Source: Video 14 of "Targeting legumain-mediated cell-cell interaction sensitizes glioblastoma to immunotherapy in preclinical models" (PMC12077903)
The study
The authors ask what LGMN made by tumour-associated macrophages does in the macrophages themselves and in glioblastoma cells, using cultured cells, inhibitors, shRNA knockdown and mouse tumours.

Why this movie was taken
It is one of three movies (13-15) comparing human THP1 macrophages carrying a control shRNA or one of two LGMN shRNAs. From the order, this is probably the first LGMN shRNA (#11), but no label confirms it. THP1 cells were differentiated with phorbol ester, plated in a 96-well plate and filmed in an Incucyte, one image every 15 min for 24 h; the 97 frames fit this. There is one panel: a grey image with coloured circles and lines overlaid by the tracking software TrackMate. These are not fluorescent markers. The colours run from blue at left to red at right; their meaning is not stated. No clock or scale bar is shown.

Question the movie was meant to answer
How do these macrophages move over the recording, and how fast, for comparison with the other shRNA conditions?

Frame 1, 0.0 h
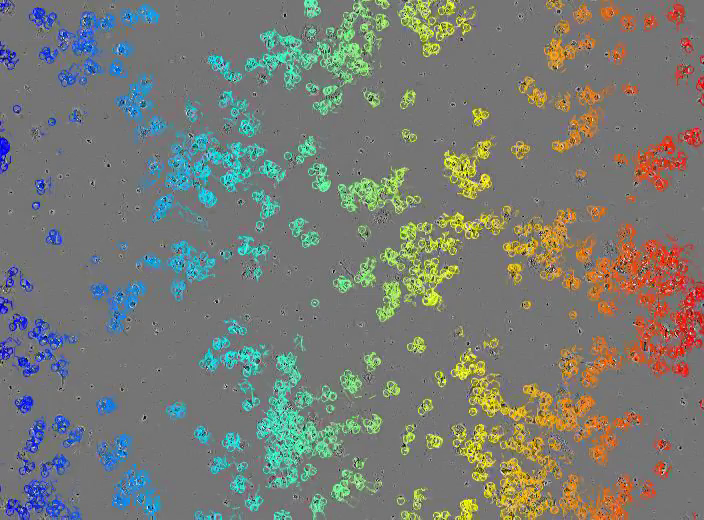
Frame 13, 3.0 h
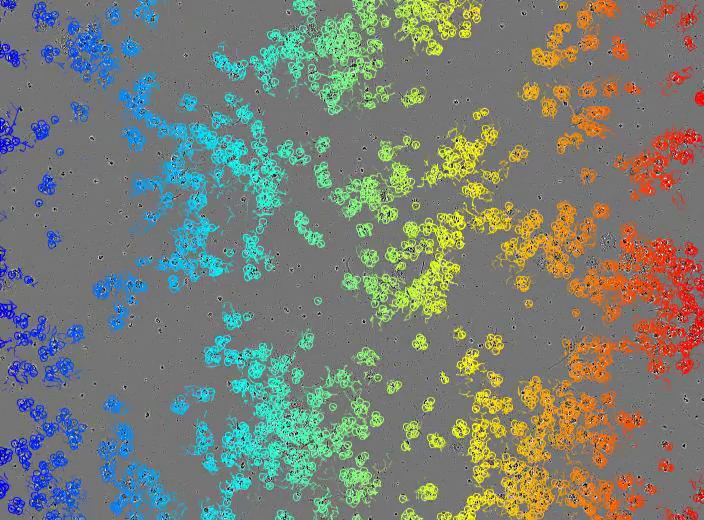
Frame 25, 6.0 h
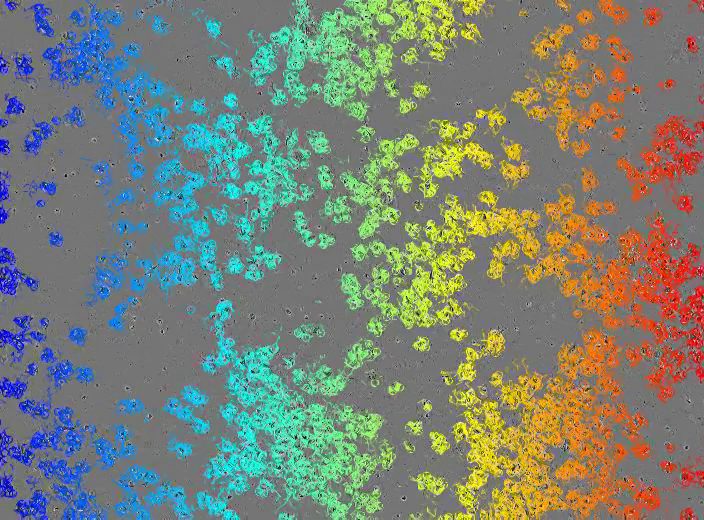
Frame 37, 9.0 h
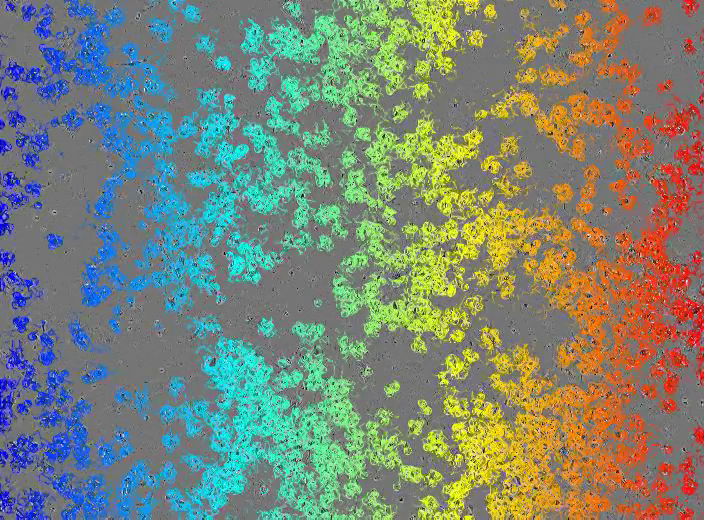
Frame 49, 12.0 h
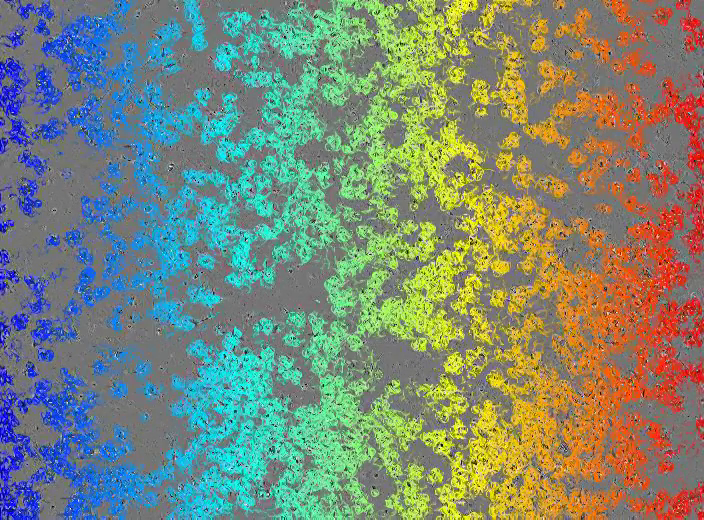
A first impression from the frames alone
Ground vacated by an early island becomes one of the longest-lasting clearings. From 0 to about 7 h a compact island sits near the right edge. Its cells shift outward and toward the edge. By about 10.75 h much of that ground is a clearing holding only a few isolated cells, and it is still open at 24 h although nearby bare plastic has filled. Free space and nearby cells are therefore not enough for refilling. Possible causes are altered or degraded substrate, adhesive residue or debris left behind, detached cells, local repulsion, or chance in a crowded, jostling sheet. A notch at the top edge late in the movie may be a second case, since it lies beside or over an early island. The notes describe this patch as clear but do not link it to earlier occupation. The overlap is judged by eye.

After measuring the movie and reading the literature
Macrophages less often refill ground they left
In 3 of 5 movies of cultured macrophages, empty ground that cells had once covered and left was refilled clearly less often than never-covered ground at the same distance from cells; in the other 2 the gap was small and often within error, and the cause is untested.

No test of the cause was possible: there is no matrix staining, no replating on used plastic, and no image without the tracking overlay. What follows concerns a pattern of refilling only.

The reader's clue was one clearing on the right, and its location needed correction. The big right-edge island stays mostly covered, and the gap in its upper corner has largely closed by 24 h. The lasting clearings stand on two smaller early cell groups beside it, covered in 81-92% and 85% of the first 29 frames. One was partly re-entered before clearing again. The top notch opened late. Of the ten largest final clearings, 8 had above-average early cover here, 6 of 10 in Video 13, and 4 of 9 listed in Video 15. Against shifted masks the excess is clear here and in Video 13 but absent in Video 15.

Refilling is the stricter test. At equal distance from cells and equal crowding, vacated ground was refilled within 4 h less often than never-covered ground: 0.47 v 0.70 here, 0.31 v 0.59 in Video 13, 0.35 v 0.58 in Video 15. In Videos 9 and 5 the gap was small and at the later time mostly within error. The clear effect is therefore in 3 of 5 movies, one field each. As Video 13 is presumably the control shRNA, knockdown is not needed.

The simplest rival is that cells keep moving away from ground just left. In most memory-free simulations such a gap fades as vacancy ages; in the three movies it is still there after 5 h. Matching for edge motion leaves most of it, although a quarter to two fifths of vacated pixels then find no match. It survives three thresholds and matching for grain.

Several results limit this. At the oldest ages, after edge matching, this movie's gap is -0.14, hardly more than the -0.12 from one simulation with mixed cell speeds and no memory. Far from cells it nearly vanishes here. Unmatched refill fractions reverse in Videos 9 and 5. Slow or clumped neighbours therefore explain the pattern about as well as a changed surface. Flat unseen cells remain possible, since vacated ground is grainier.

The paper reports speeds, Transwell counts and growth. The nearest paper opened describes footprints that attract cells, the opposite direction. A decisive test is to remove a first batch of macrophages, replate a second, and compare entry into mapped used and unused ground.

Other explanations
1. Persistent outward movement, with edges retreating from just-vacated ground. For: slow persistent simulations give young-age deficits of 0.2 or more; one fast persistent run still had -0.09 at the oldest age. Against: most runs fade towards zero with age, whereas 3 of 3 shRNA-set movies keep -0.20 to -0.30; edge matching leaves most of the gap. About 15% as whole cause.
2. Lasting differences among neighbouring cells, or collective flow. For: one of two mixed-speed runs gave -0.12 at age 20+; one of two flow runs gave -0.12 before edge matching and -0.07 after. The values in Videos 9 and 5, and this movie's smallest value (-0.14), are in or near that range. Against: the other shRNA-set values reach -0.20 to -0.27. About 40%, the most likely single alternative and as good as a changed surface on present evidence.
3. Flat untracked cells or debris fill the vacated ground. For: it is grainier at equal distance (8-14 px, frame 49: 6.4 v 4.5 here), and in Video 15 the same pixels are grainier after a visit than never-visited ground at that time. Against: matching on grain leaves the deficit (0.48 v 0.74); same-pixel grain is inconsistent here. Compression adds grain and a thin cell could be invisible. About 15%.
4. Tracker or overlay artefact. Against: three thresholds agree; spots arising away from cells give only 1-3% of refilling. About 10%.
5. Chance: unlikely for the field-wide gap, possible for any single clearing, including the top notch.

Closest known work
PMC8257581 (opened in passages): migrating cells leave long-lived footprints that determine later paths. Same: local memory of earlier occupation. Different: there footprints attract cells and aid adhesion, shown with conditioned surfaces on micropatterns. Left as new here: reduced refilling of vacated ground by macrophages, opposite in direction, seen in 3 of 5 movies without a surface test. PMC10431708 (search abstract only): fibroblast tracks guide cancer cells, again attractive. PMC9786993 (search abstract only): retraction fibres and migrasomes, a possible residue, no refilling effect. Searches in checks found no report of the effect; they cover open titles and abstracts, and several returned mostly unrelated papers.

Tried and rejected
Time correlation of grain gave no answer on residue versus live cells. Same-pixel grain before and after a visit was inconsistent here, raised in Video 15. The first simulation had too low a coverage; its slow runs ended at -0.03 to -0.07 at the oldest age.
Went against my reading: Video 15 clearings do not lie on early islands. Two of the ten largest clearings here had little early cover (0.15 and 0.28). Videos 9 and 5 are weak. Unmatched fractions of pixels ever refilled, vacated v never: 0.66 v 0.77 here, 0.56 v 0.64 in Video 13, only 0.57 v 0.59 in Video 15, and reversed in Videos 9 and 5 (0.64 v 0.56, 0.66 v 0.47); vacated ground tends to lie nearer cells, so I rely on matching. More than 12 px out the gap nearly vanishes here and reverses slightly in Video 5 (0.30 v 0.27).

